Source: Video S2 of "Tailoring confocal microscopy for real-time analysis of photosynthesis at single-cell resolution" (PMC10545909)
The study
The authors add a red LED source to a confocal microscope to measure chlorophyll fluorescence and its non-photochemical quenching (NPQ, dissipation of excess light as heat) in single cells and plastids of mosses, symbiotic algae and leaves.

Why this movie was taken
It is part of testing the method on moss protonema (Physcomitrium patens filaments), here most likely the lhcsr1-2 knockout, which lacks the NPQ effectors LHCSR1 and LHCSR2. The opening frame is a schematic of the method. Four time series, apparently one after another, show summed projections of 15-20 slices. Artificial colour gives raw chlorophyll fluorescence (last frame: 40, dark, to 1148, white). Images are 1 min apart, played at 1 per second; the general protocol is 3 points in the dark, 6 under red actinic light (500 µmol photons m−2 s−1), then 6 in the dark. The last frame's clock reads 14:11 (presumably min:s); scale bar 50 µm.

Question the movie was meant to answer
Does chlorophyll fluorescence in these cells change when actinic light is switched on and off, and if so how much and how fast?

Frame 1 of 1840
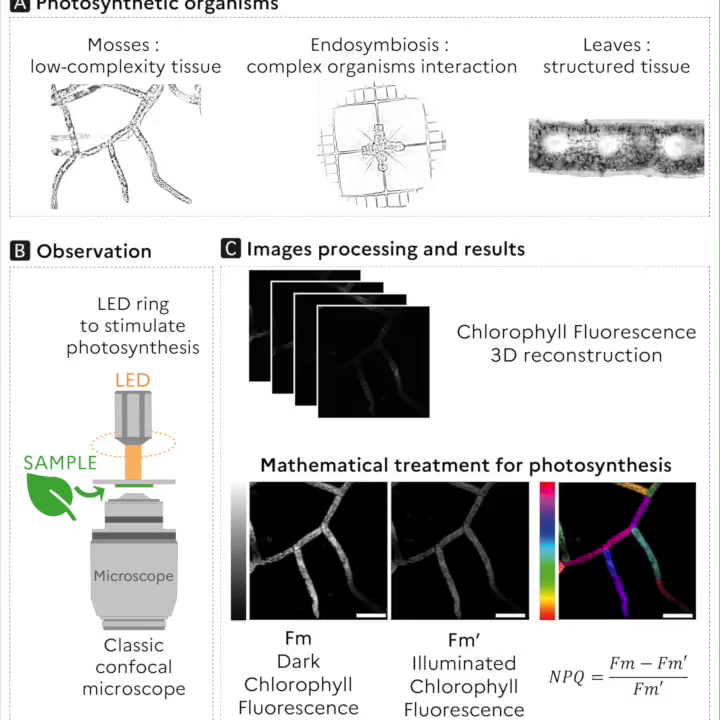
The system is moss protonema: branching filaments of single cells joined end to end, each lined with chloroplasts. Chlorophyll in the thylakoid antennae passes absorbed energy to photosystem reaction centres, and what is neither used in photochemistry nor lost as heat can re-emerge as fluorescence. From other work, strong light drives electron transport that acidifies the thylakoid lumen. In Physcomitrium, LHCSR proteins and PSBS respond to this by promoting heat dissipation, helped by zeaxanthin. Fluorescence then falls, and it recovers in darkness as the proton gradient relaxes.

This frame shows no living response yet, only the authors' plan: an LED excites photosynthesis while the confocal reads chlorophyll fluorescence. In the example filaments, the cells fluoresce less under illumination (Fm′) than in darkness (Fm), and the NPQ map assigns neighbouring cells different values, so quenching can be compared cell by cell. Comparing Fm with Fm′ requires the measuring light to close the photosystem II centres in both states; otherwise changes in photochemistry would also alter the signal.

The coming series test whether light lowers fluorescence and darkness restores it. If these are lhcsr1-2 plants, I expect a weak fall, with any remainder probably from PSBS, photoinhibition or chloroplast movement.

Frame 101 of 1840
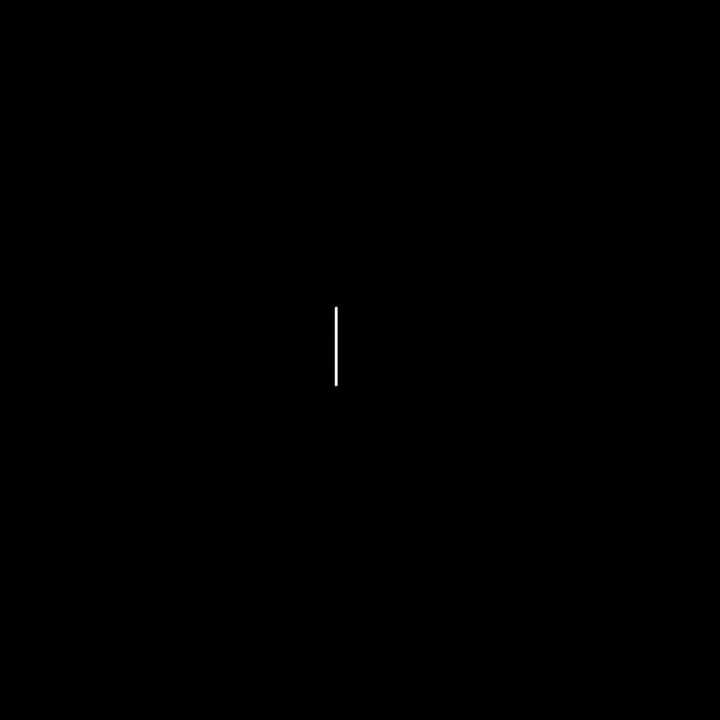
The moss has still shown no response, because no living cells have been imaged yet. The single line on the dark screen is almost certainly part of a title animation rather than a chlorophyll-filled filament, and the darkness around it says nothing about quenching or the dark-adapted state.

What has changed is our confidence in the genotype. A title card names this as Supplementary Video 2 of Storti et al. 2023, so the coming cells are more likely to be the lhcsr1-2 knockout than wild type, although the card does not name the plants. If they are, their antennae lack the main proteins that turn lumen acidification into heat loss. Their fluorescence should then stay nearly level when the actinic light comes on, and a deep, quickly reversible fall would count against that identification.

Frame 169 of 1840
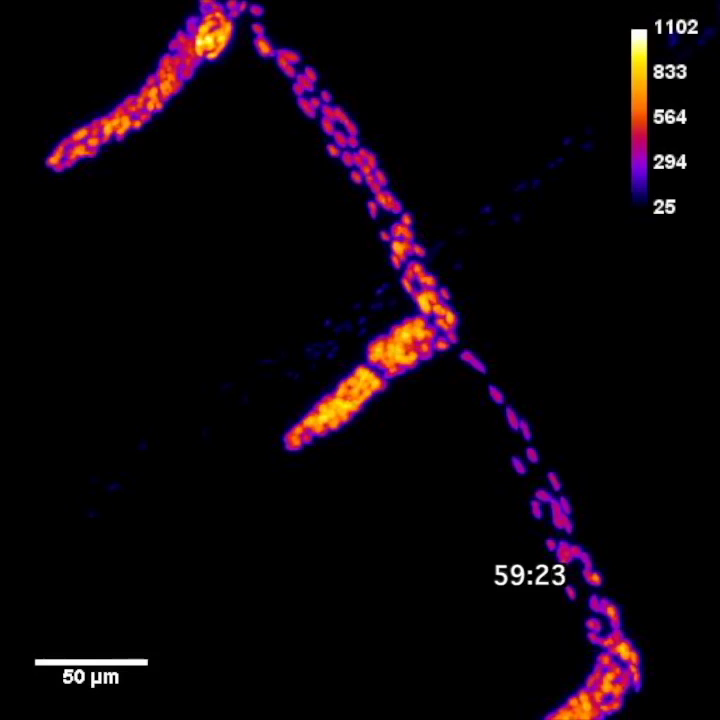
The living mutant now appears, giving a starting level of chlorophyll fluorescence against which any quenching can be judged; one time point cannot yet show a response. The earlier note's doubt about wild type can be dropped, because the title names an "NPQ mutant", although lhcsr1-2 itself remains inferred.

The main filament's long cells hold sparse chloroplasts, spindle-shaped in one cell as is typical of caulonema-like cells, while its short side branches are packed with plastids, as in chloronema. The branches fluoresce about twice as strongly or more, but the summed slices add overlapping plastids, so this probably reflects chloroplast packing and depth rather than weaker quenching. Each cell should therefore be compared with itself over time.

The clock probably counts seconds and frames of playback at one image per second, so 59:23 is one playback frame before zero and this is the first image of the series. By the protocol the cells should still be dark-adapted.

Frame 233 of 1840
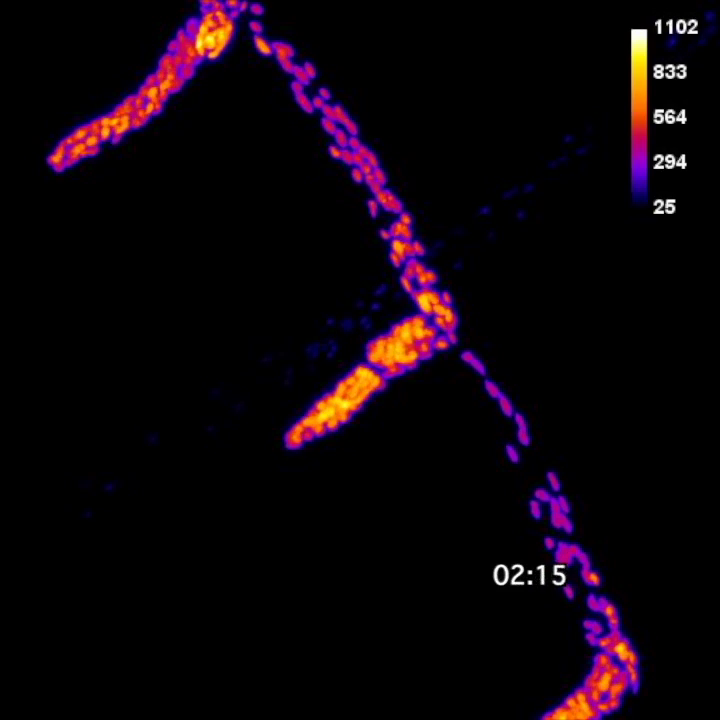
The mutant's chloroplasts hold their fluorescence steady through the first three images, about two minutes, while some of them change position. The densely packed branch cells stay within about 1–2% of their starting signal, and plastids in the sparse filament shift without an obvious loss of brightness.

By the protocol these are the three dark images, and the background stays uniformly dark, which agrees. Repeated scanning is therefore not itself driving visible quenching or bleaching, and a change of a few percent after the light comes on should be detectable in the packed cells.

In the cell below the branch, several plastids slide about 3–7 µm along its axis, closing up into a row toward the branch. In this moss, chloroplasts are known to move along both microtubules and actin (PMC4853393), so cytoskeletal transport is likely, whether spontaneous or triggered by the scanning light. Because plastids move, fluorescence must be followed per cell or per tracked plastid.

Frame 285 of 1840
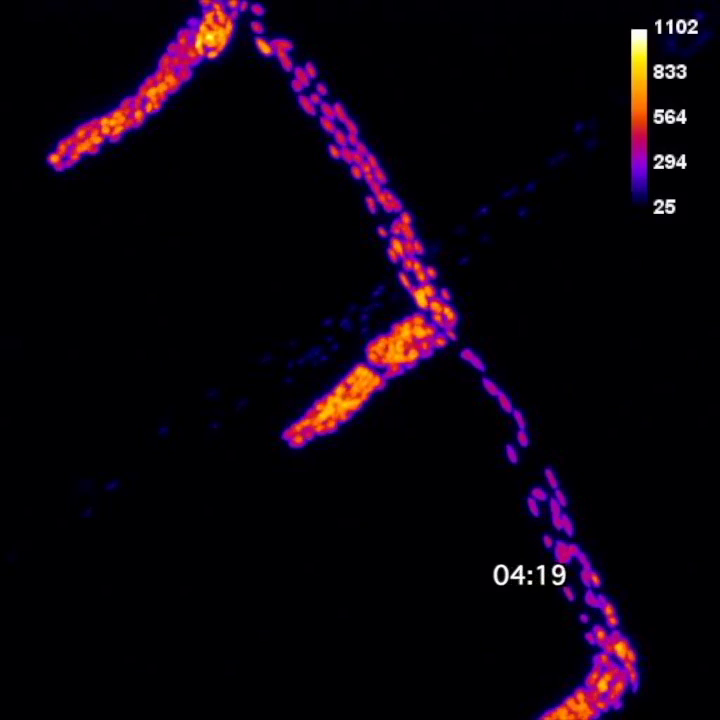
The mutant's packed branch cells quench a little as the actinic light comes on. The whole background brightens slightly at image 3, probably from stray actinic light, which places the onset where the protocol puts it, after three dark images; the current image is the second under light. The branch's tip cell loses about 6% of its fluorescence in the first of these images and its inner cell about 4%, and both stand about 10% below their dark level by the second. The upper branch falls less, by about 4%. Stray light would add signal, so it can only hide such a fall.

That is a small response, as expected of antennae lacking LHCSR. Lumen acidification within a minute could still engage PSBS, which is known to quench alongside LHCSR in this moss (PMC13150299). Plastids also shift slightly in the branch tip and main filament, so altered overlap could contribute. The dim isolated plastids stay within about 3%, but there the stray light could mask a dip of a few percent. Recovery in darkness would be the test of pH-dependent quenching.

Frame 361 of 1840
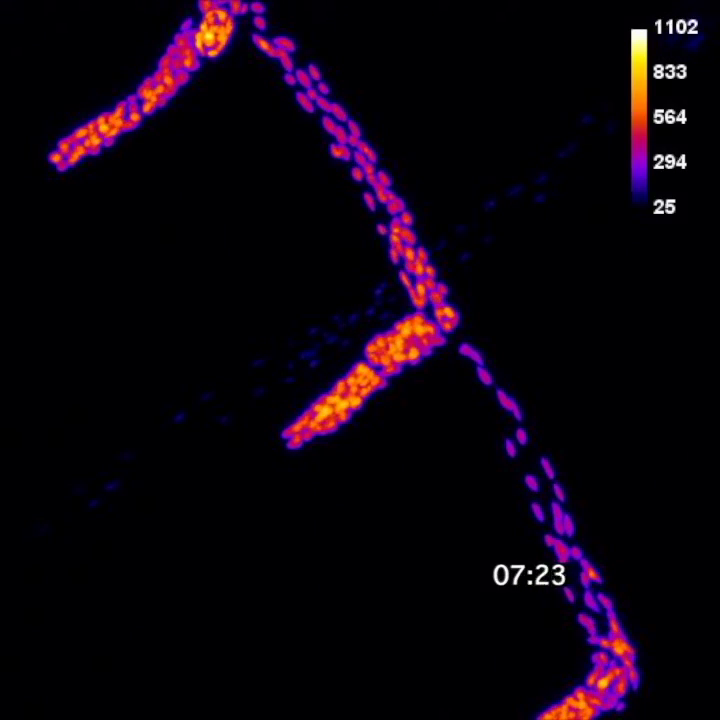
The mutant's chloroplasts keep most of their fluorescence through about three more minutes of actinic light, sinking only slowly after the early dip. The packed branch cells lose roughly another 5% and end about 15% below their dark level, while the upper branch ends about 9–10% below. They had been level in darkness, so this slow loss goes with the light rather than with scanning alone. Slow quenching through zeaxanthin or photoinhibition, some bleaching by the light, or plastids spreading apart could each produce it.

Wild-type filaments, recorded separately by the same method, lose about 40–50% of their fluorescence, most of it in the first two images under light. Nothing that deep or fast happens here, which fits antennae without LHCSR, in which lumen acidification has little quenching effect. PSBS could account for much of the early dip.

The plastids keep travelling: in the sparse cell a cluster separates into individuals, while at the end of the cell above, others gather beside the branch. Strong light can make chloroplasts of this moss move away, but these plastids already moved in the dark period and show no shared direction, so a light-avoidance response is not demonstrated.

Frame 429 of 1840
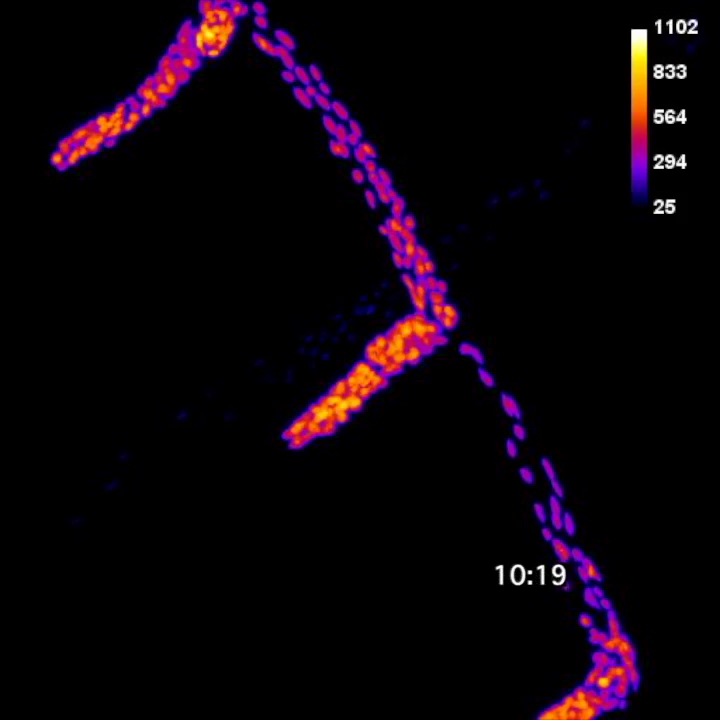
The mutant's cells pass from actinic light into darkness here, and their fluorescence rebounds only slightly. The raised background ends at image 9, exactly six images after it began, so image 8 was the last under light and the next two are dark. The branch's tip cell regains about 3% of its starting signal by image 10 and its inner cell about 1–2%; the upper branch hardly changes. When light stops, electron transport stops pumping protons and the lumen gradient should collapse, releasing pH-dependent quenching within minutes. Little had built up, so there is little to release, as expected without LHCSR. The small return gives the early dip some support as PSBS-dependent quenching, but most of the loss remains and so must be slower to reverse, or due to bleaching or plastid rearrangement.

The faint crossing filament fades at the same image. It had brightened when the light came on, so its dim plastids were probably lifted into view by the stray light rather than responding themselves.

Some plastids in the sparse cell still creep a few micrometres toward the branch. Movement before, during and after the light suggests ongoing cytoskeletal transport that does not need actinic light.

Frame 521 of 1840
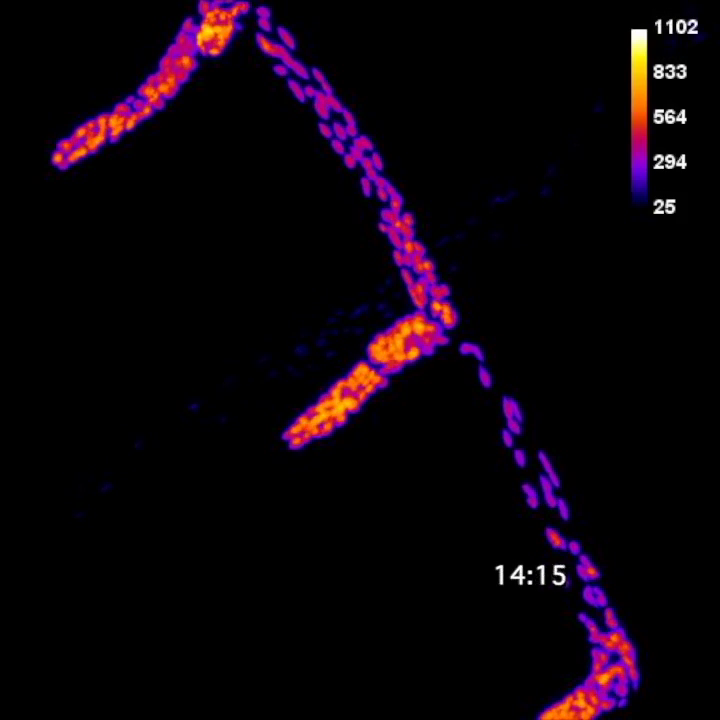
The mutant's chloroplasts complete about four more minutes of darkness without any further rise in fluorescence, so no slow release of quenching emerges. The packed branch cells stay about 13–17% below their starting signal, and the isolated plastids below them dim by only a few percent. Image 14, counted from zero, is the fifteenth and matches the 3 + 6 + 6 protocol, so this series is complete. The losses made under light are therefore not reversed within six dark images. Zeaxanthin-linked quenching can take 10–60 min to relax (PMC13150299), and photoinhibition longer, so a little of either could persist; bleaching and plastid spreading are alternatives. The slow fall also stops in most packed cells once the light is off, which ties much of it to the light. The stray light marks when the light was on, though not how hard it drove photosynthesis.

In the sparse cell, several plastids glide a few micrometres toward the branch while those nearest it hardly move. This cell now shows a shared direction, which my earlier note had denied; the plastids are probably being carried along its lengthwise cytoskeleton.

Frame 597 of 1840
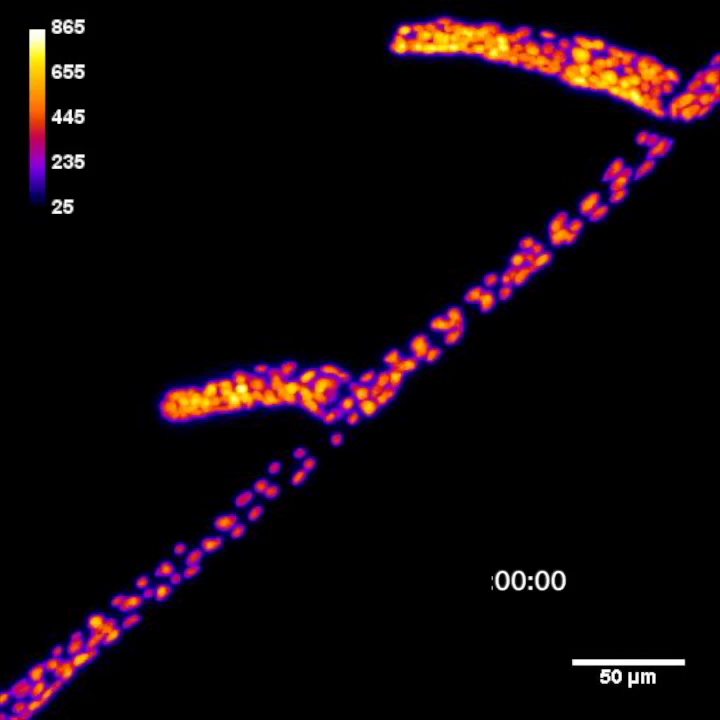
A second filament of the mutant, from a separate recording, now gives a fresh starting level of chlorophyll fluorescence; one image at time zero, presumably dark-adapted, cannot show quenching. The title again names the NPQ mutant, so this tests whether the flat response of the first filament repeats, but it is not the missing wild-type control. Its "in min" label supports reading the clock's first number as minutes.

The architecture recurs: long, sparsely filled cells bear short branches packed with chloroplasts. Plastids crowd where the lower branch joins its parent cell, then nearly vanish just beyond, probably at the cross-wall, as expected if the branch arose near that cell's apical end. The sparse cells' plastids are rounder than the earlier spindles, and in the upper cell they sit in small clumps. The narrower intensity scale exaggerates brightness, yet these plastids still seem closer to their branches in signal, perhaps because of depth, overlap or chlorophyll content.

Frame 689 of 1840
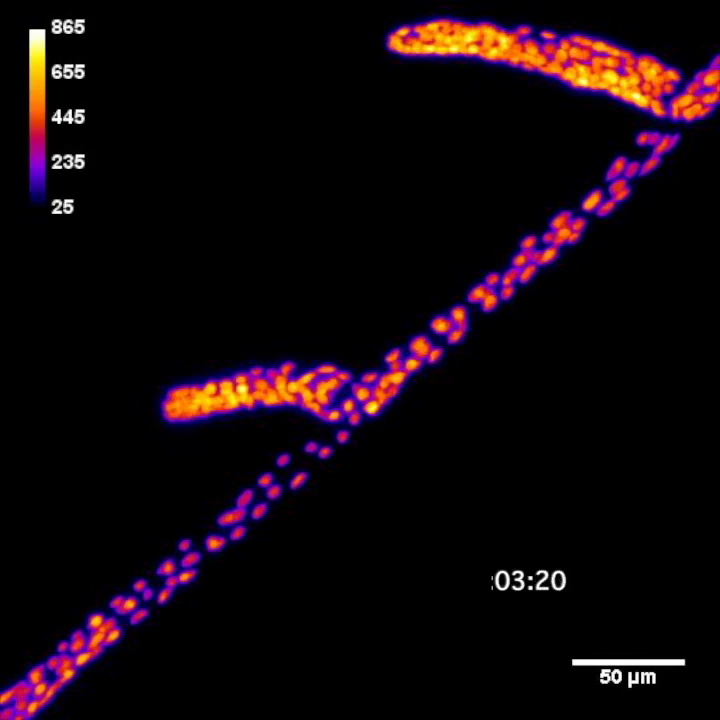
The second mutant filament keeps its chlorophyll fluorescence level over three minutes while its chloroplasts rearrange, much like the first did in darkness. Both branches stay within about 1% of their starting signal through image 3. The background is unchanged too: in the first filament it rose at the first image under light, so here the cells have probably had four dark images and the actinic light is not yet on. The steadiness again shows that scanning alone neither quenches nor bleaches these cells, giving a good baseline for the light.

In the sparse cell below the lower branch, plastids near the junction slide up to about 8 µm toward it, while others close by hardly move. Clumps in the cell above partly spread out. Such selective movement suggests cytoskeletal transport of individual plastids rather than drift of the whole filament. It happens before the actinic light, so that light is not the trigger, though scanning light could be.

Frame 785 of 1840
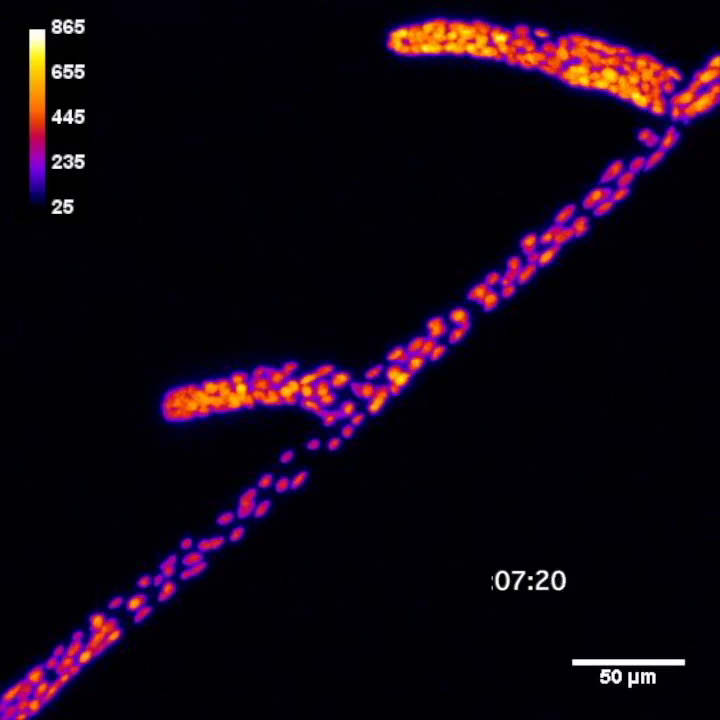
The mutant's chloroplasts undergo a small, quick quenching as actinic light comes on. The background rises at image 4 and stays raised, probably from stray actinic light, which would mask rather than create a fall. In that same image the lower branch cell loses about 9–10% of its fluorescence, with its plastid arrangement hardly changed, so altered overlap is a weaker explanation than in the first filament. Over the next three images it sinks more slowly, to about 16% below its dark level. The upper branch loses only about 2% at first and reaches 8% more gradually, so the two branches differ in speed as well as size.

The fast step fits residual pH-dependent quenching, probably through PSBS, with LHCSR-dependent quenching missing. The slow part resembles the light-associated decline in the first filament and could be slower quenching, photoinhibition or bleaching. Recovery in darkness would show how much of each is reversible.

In the sparse cell, several plastids still creep about 2–5 µm toward the branch while others barely move, so cytoskeletal transport probably continues under light.

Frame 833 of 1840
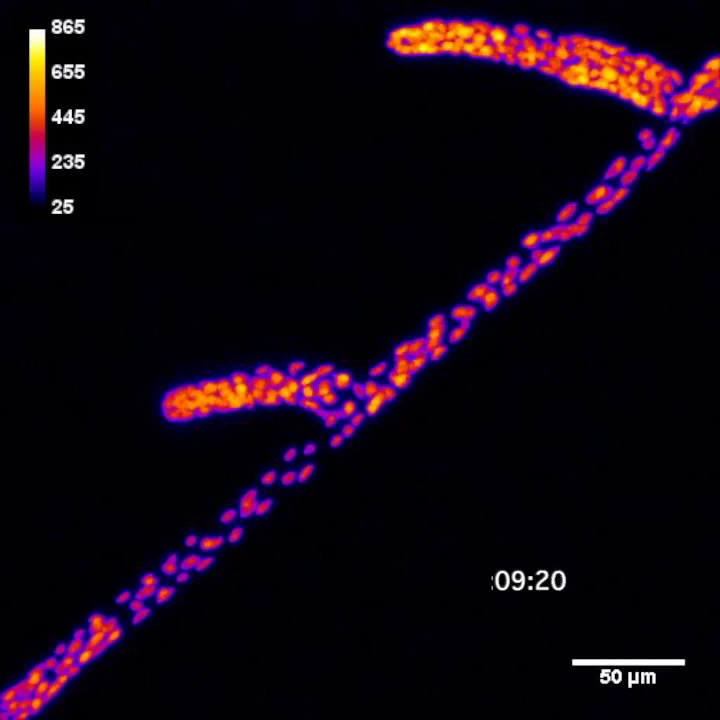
The mutant's chloroplasts hold the lowered fluorescence through two more images of actinic light, and the slow decline nearly levels off. The lower branch cell loses only about 1% per image, ending about 19% below its dark level, and the upper branch about 11–12% below. Stray light still raises the background in image 9, so images 4 to 9 are the six under light and reversibility cannot yet be tested. A fast step followed by a shallow, slowing decline fits limited pH-dependent quenching, probably through PSBS, plus a slower light-driven loss; it leaves little room for the deep LHCSR-dependent part.

In the sparse cell, several plastids move about 2–4 µm toward the branch, but one close to the junction slips about 2 µm away, toward its neighbour. Opposite motion within one cell argues against filament drift or bulk flow and strengthens the case for cytoskeletal transport of individual plastids.

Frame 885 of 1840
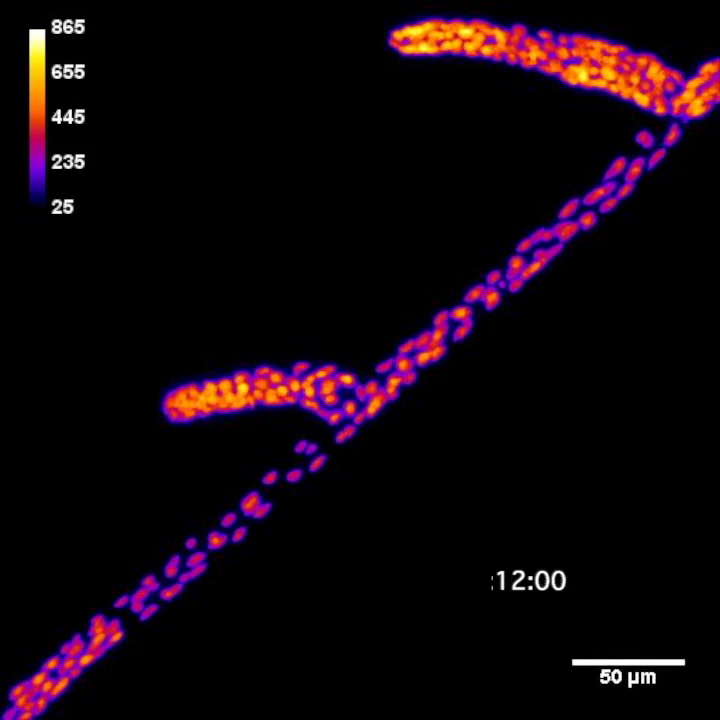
The mutant's chloroplasts release part of their quenching as the actinic light goes off. The background falls back at image 10 after staying raised for images 4 to 9, exactly six images, so it marks the actinic period. In that first dark image the lower branch cell regains about 5% of its starting fluorescence with its plastid pattern largely kept, and then holds level; the upper branch regains about 2%, one image later. Losing stray light would lower the signal, so it cannot explain the rise. Recovery within a minute or two suits pH-dependent quenching, probably through PSBS, relaxing as the lumen gradient collapses. About two thirds of the lower branch's loss remains, so most of it relaxes more slowly or was not quenching at all. The isolated plastids show no clear rebound, though loss of stray light could hide a small one.

In the sparse cell, two plastids near the junction move about 6–7 µm toward the branch while another barely shifts, so selective transport continues in darkness.

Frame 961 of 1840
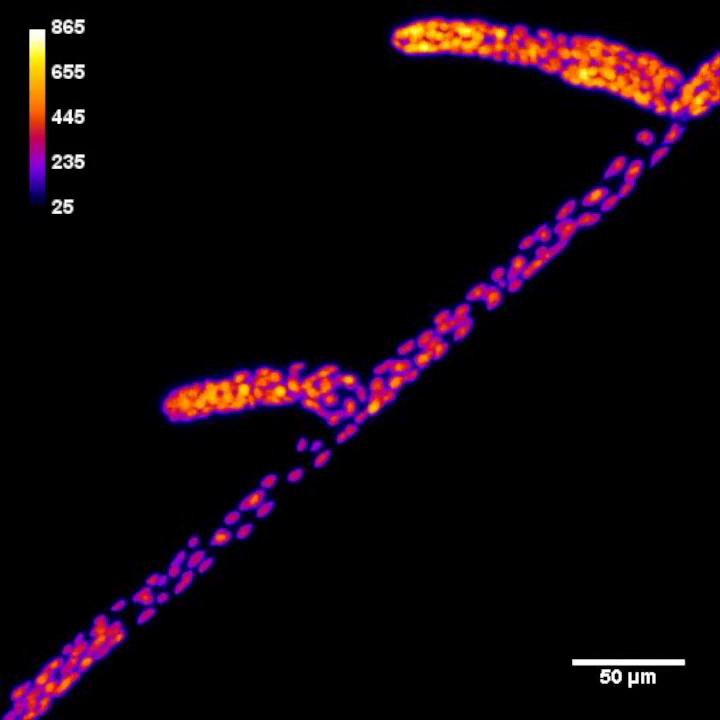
The mutant's chloroplasts have finished their small recovery: over the last three minutes of darkness the lower branch cell keeps most of its regained fluorescence, slipping by about 1% per image, and the upper branch, including its tip, stays level. A recovery this shallow and brief fits a little pH-dependent quenching, probably through PSBS, with LHCSR-dependent quenching missing. What was lost slowly in the light does not return within six dark images.

The plastid pattern changes once more after image 14, giving an image 15. This series therefore has four images before the light, six under it and six after, one dark image more than the first filament's, so each filament's response must be timed from its own light onset.

In the sparse cell, several plastids creep about 2–3 µm toward the branch while one slips slightly back. The brightest new spot lies where plastids crowd together beside the junction, probably from overlap.

